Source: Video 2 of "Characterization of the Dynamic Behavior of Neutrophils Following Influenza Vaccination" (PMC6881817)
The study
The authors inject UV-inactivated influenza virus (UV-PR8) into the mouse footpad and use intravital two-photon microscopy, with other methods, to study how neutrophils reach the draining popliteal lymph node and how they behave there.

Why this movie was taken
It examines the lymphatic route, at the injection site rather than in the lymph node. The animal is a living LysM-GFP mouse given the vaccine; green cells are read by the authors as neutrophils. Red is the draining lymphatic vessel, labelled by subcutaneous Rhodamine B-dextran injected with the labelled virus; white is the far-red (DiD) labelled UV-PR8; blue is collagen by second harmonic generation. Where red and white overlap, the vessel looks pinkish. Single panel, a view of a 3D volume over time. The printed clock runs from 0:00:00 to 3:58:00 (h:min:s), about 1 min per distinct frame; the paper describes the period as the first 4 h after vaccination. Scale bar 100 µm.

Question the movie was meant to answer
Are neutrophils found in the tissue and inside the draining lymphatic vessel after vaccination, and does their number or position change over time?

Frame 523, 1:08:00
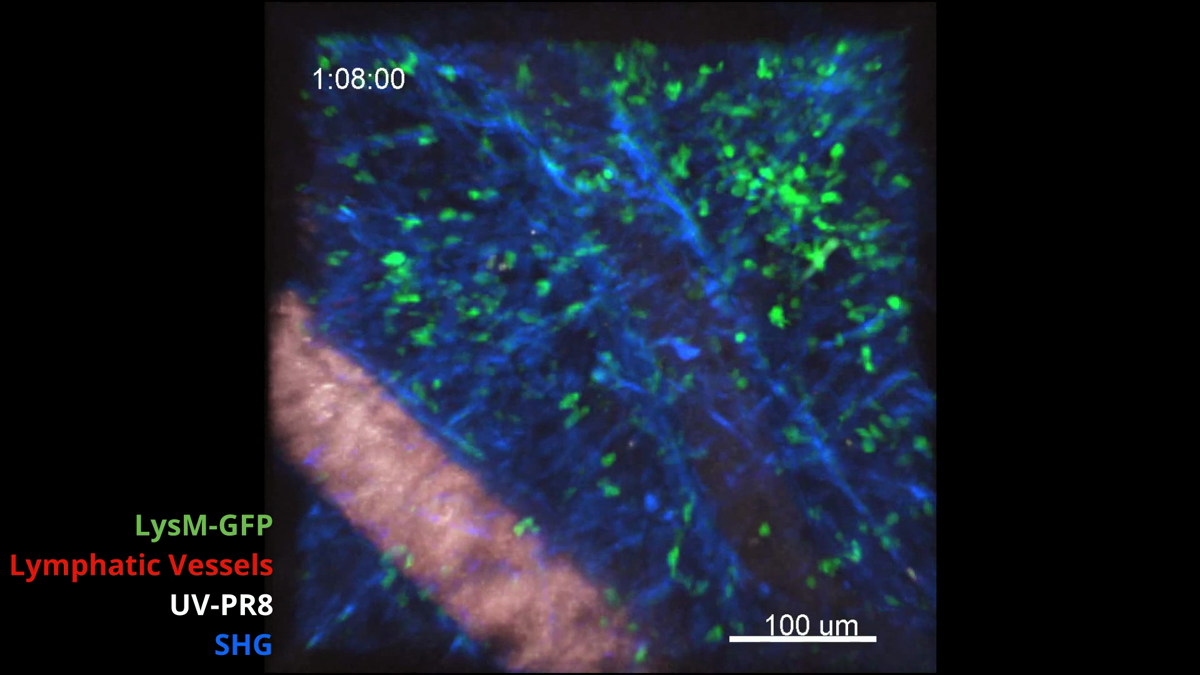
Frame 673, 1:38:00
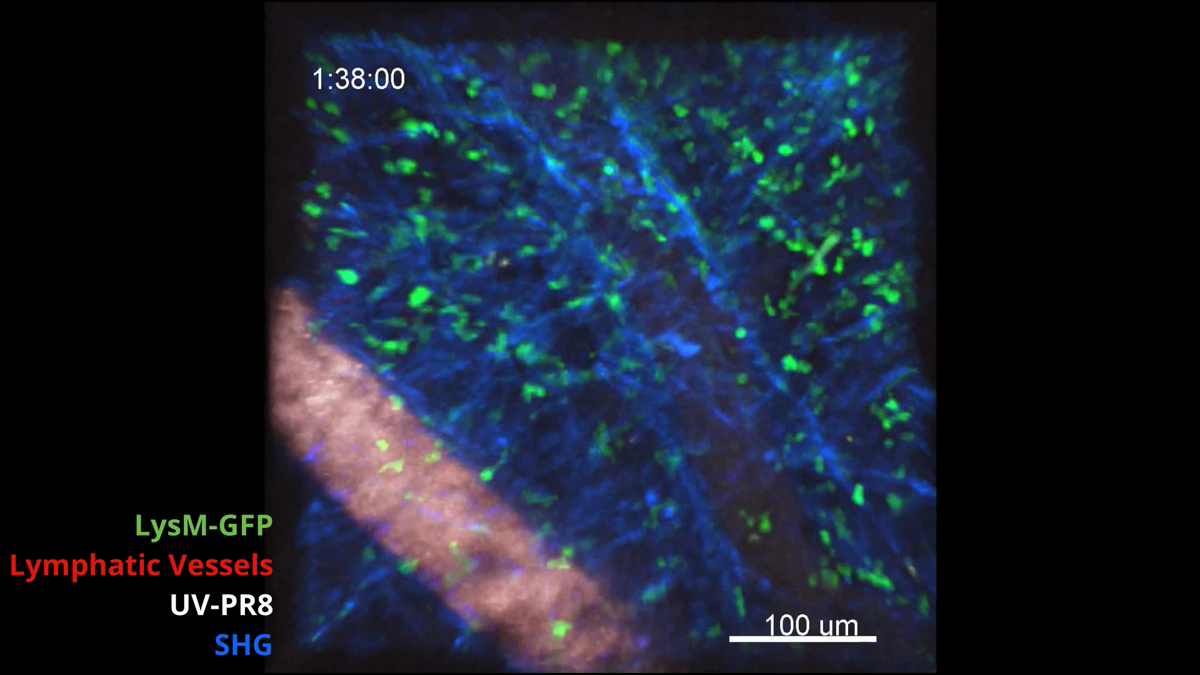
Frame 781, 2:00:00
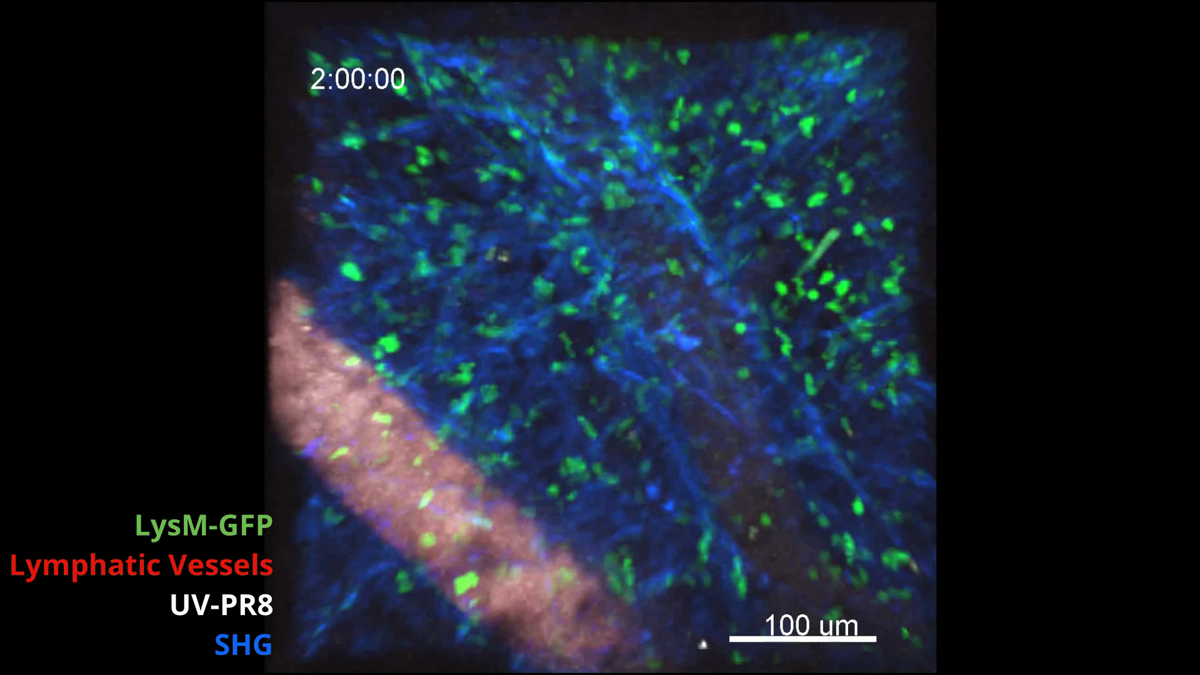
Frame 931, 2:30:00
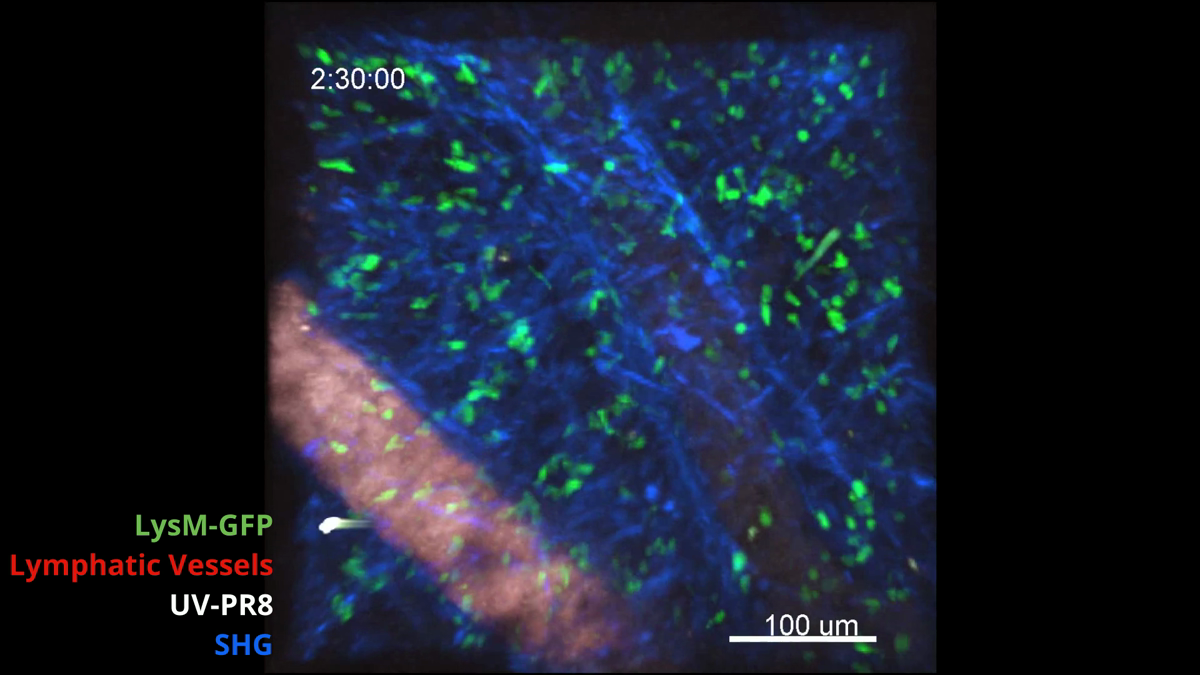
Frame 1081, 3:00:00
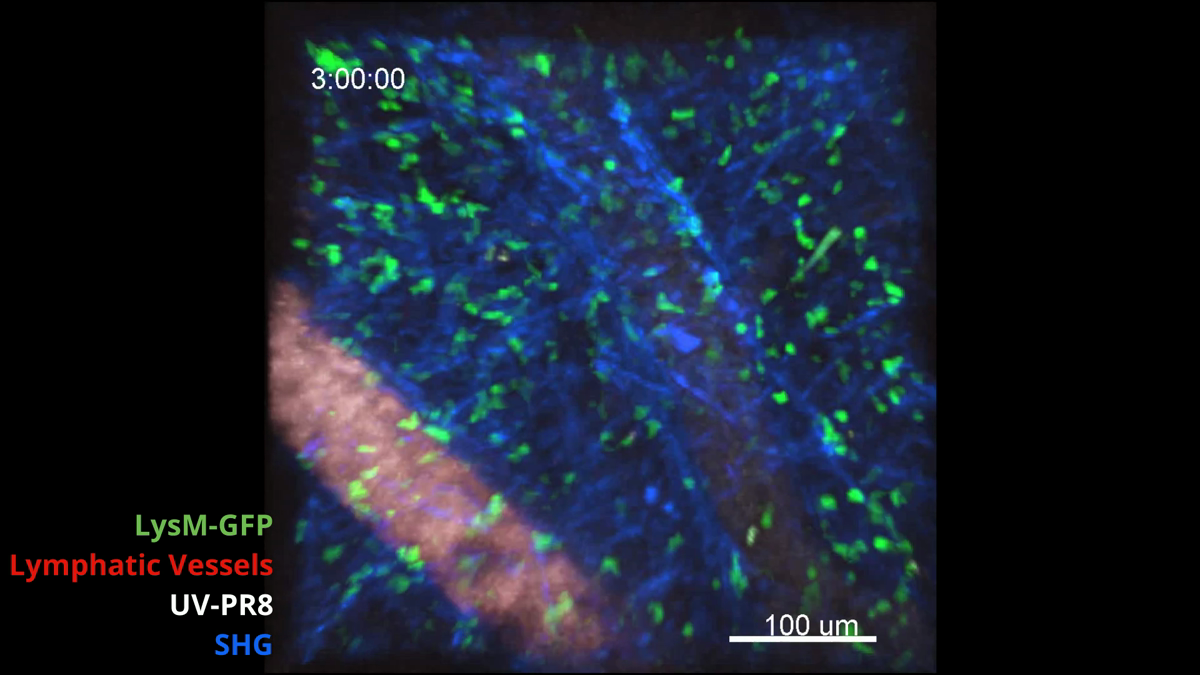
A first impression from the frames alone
One short stretch of the lymphatic edge is occupied by LysM-GFP cells again and again, like a preferred gateway. Seen: a GFP cell or small group sits at nearly the same margin spot at 1:07-1:08, 2:43, 2:50, 3:00, 3:24, 3:38, 3:44, 3:51 and 3:58, while much of the rest of that end is sparse. Shapes and group size differ between views, so this looks like repeated visits rather than one arrested cell, though long-term residence is possible. From about 2:16 a thin collagen strand is visible crossing the vessel here. Known: leukocytes elsewhere enter lymphatics at discrete sites and can follow fibres. Inference: the strand may guide cells, or the wall may be locally permissive (junction type, chemokine or valve region). The notes report only that contact is probably favoured at some stretches, without a specific site.

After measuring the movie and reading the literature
Repeated visits at lymphatic edge; gateway not shown
Green immune cells do keep turning up at one notched spot on the edge of a lymphatic vessel, but the edge there is occupied no more often than average, the hints of extra traffic just inside it depend on how they are measured, and the movie cannot show whether cells enter the vessel there.

The tests that would decide this, depth through the wall, a wall stain and a second vessel, cannot be run: the movie is a rendered volume and no other movie of the paper shows a draining lymphatic. What follows concerns one vessel in one animal.

At the injection site of a vaccinated mouse, LysM-GFP cells spread through tissue beside a dye-filled lymphatic. The first reader saw cells repeatedly at one notch in its edge and proposed a gateway.

The sightings are real. Cells lie in the same 10 µm window in 8 of 9 named frames. After drift correction, a small disc there is empty for 67 minutes and then has 15 occupied episodes; minute-by-minute views suggest several cells, not one. The 1:07 cell is about 20 µm away.

Preference is not established. On the outline the site is occupied in 37% of 172 minutes, equal to the margin average. In 86 minutes away from every still the reader saw, it is 38% against 39%. The same scan does find a strong hotspot in the nearby matrix over the full period, but misses it in the last 39 minutes, so short negatives are weak.

Several measurements point the other way. Five micrometres inside the outline, bright cells after 2:40 occupy the site in 52% of minutes against 30% (scan-corrected p = 0.02), and a wider window is positive over the whole period (p = 0.004). In unseen minutes the bright-cell excess persists but is not significant after correction (49% against 29%, corrected p = 0.18). Eight of 23 tracked outline crossings fall here, against 16% of nearby detections (p = 0.02, uncorrected); this is lost with longer linking. At that setting four go in and four out, so there is traffic but no net entry. The matrix just outside is nearly empty, so spill-over is a poor explanation.

I therefore favour general crowding seen at a landmark, at about even odds, with a weak local tendency next. Entry, fibre guidance, chemokine and wall type are untested or unsupported. Occupancy along the strand is not exceptional, and the strand is measurable from the start rather than from 2:16.

The paper plots neutrophil density inside this vessel against time, with no map along the wall; its hotspots are in lymph node venules and swarms. Lymphatic hotspots for neutrophils are already described in a review I opened, so a confirmed site would be a new case of a known kind.

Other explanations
1. Weak real tendency for cells to loiter at, or pass through, this part of the projected outline, without shown entry (about 35%). For: the inside-outline and crossing results above. Against: depends on threshold, offset and linking; at the longest linking distance no crossing setting is significant (p 0.10-0.70).

2. True lymphatic gateway (about 10%). For: at some settings inward crossings exceed exposure (for example 7 of 19, p = 0.023). Against: at the main setting crossings are balanced, 4 in and 4 out, and no depth or wall marker exists, so crossing the outline is not crossing the wall.

3. Cells wholly in tissue over or under the vessel (about 5% as sole explanation, not separable from the others). For: cells at the strand look teal. Against: additive display colour is not depth.

4. One arrested cell: rejected for the series; a cell staying near 80 µm at about 1:38-1:53 contributes.

5. Fibre guidance: not supported. GFP cover along the strand is 0.099; most parallel shifts give 0.025-0.114, one 0.132, one mirrored line 0.154.

6. Drift, splicing or SHG leakage: drift corrected; the site is empty before 1:07 although the strand is already measurable.

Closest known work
Nearest opened: PMC8393351 (keyword passages), a review stating that neutrophils open lymphatic endothelial junctions and that the gap serves as a hotspot for rapid neutrophil transmigration, citing Rigby 2015 (not opened). Same: neutrophil gateway in lymphatic endothelium. Left as new, if real: one site in a living footpad lymphatic after vaccination; entry is not shown here.
PMC11294460 (keyword passages): dendritic cells prefer lymphatic multicellular junctions with CCL21 release. Same: discrete sites. Differs: cell type, resolved junctions.
PMC5347029 (keyword passages): intravital neutrophil entry and crawling in cremaster lymphatics. Same: cells and vessel type. Differs: tissue, stimulus; the passages returned showed no single repeated site.
Not opened: PMC4479041, PMC6456621. Pflicke and Sixt 2009 seen only as a cited title.

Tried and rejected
My first held-out test dropped minutes near the named positive frames (25% against 32%). It is biased downwards at the site, and I withdraw it as evidence; dropping minutes near every still replaces it. My earlier statement that other margin bins have similar crossing counts was too strong: at the site they are 8 of 23 against a 16% exposure share, though unstable across settings. Block-shift nulls of 10-45 min, three thresholds and several offsets were run. Strand-aligned occupancy: no clear effect. Strand appearing only at 2:16: its blue contrast is 24-30 units from the start, peaks at 43 after 2:40 and is 4 in the last 19 min; that final drop may be fading, movement off the fixed line or crowding. Cannot be run: depth, wall staining, other lymphatics or animals.

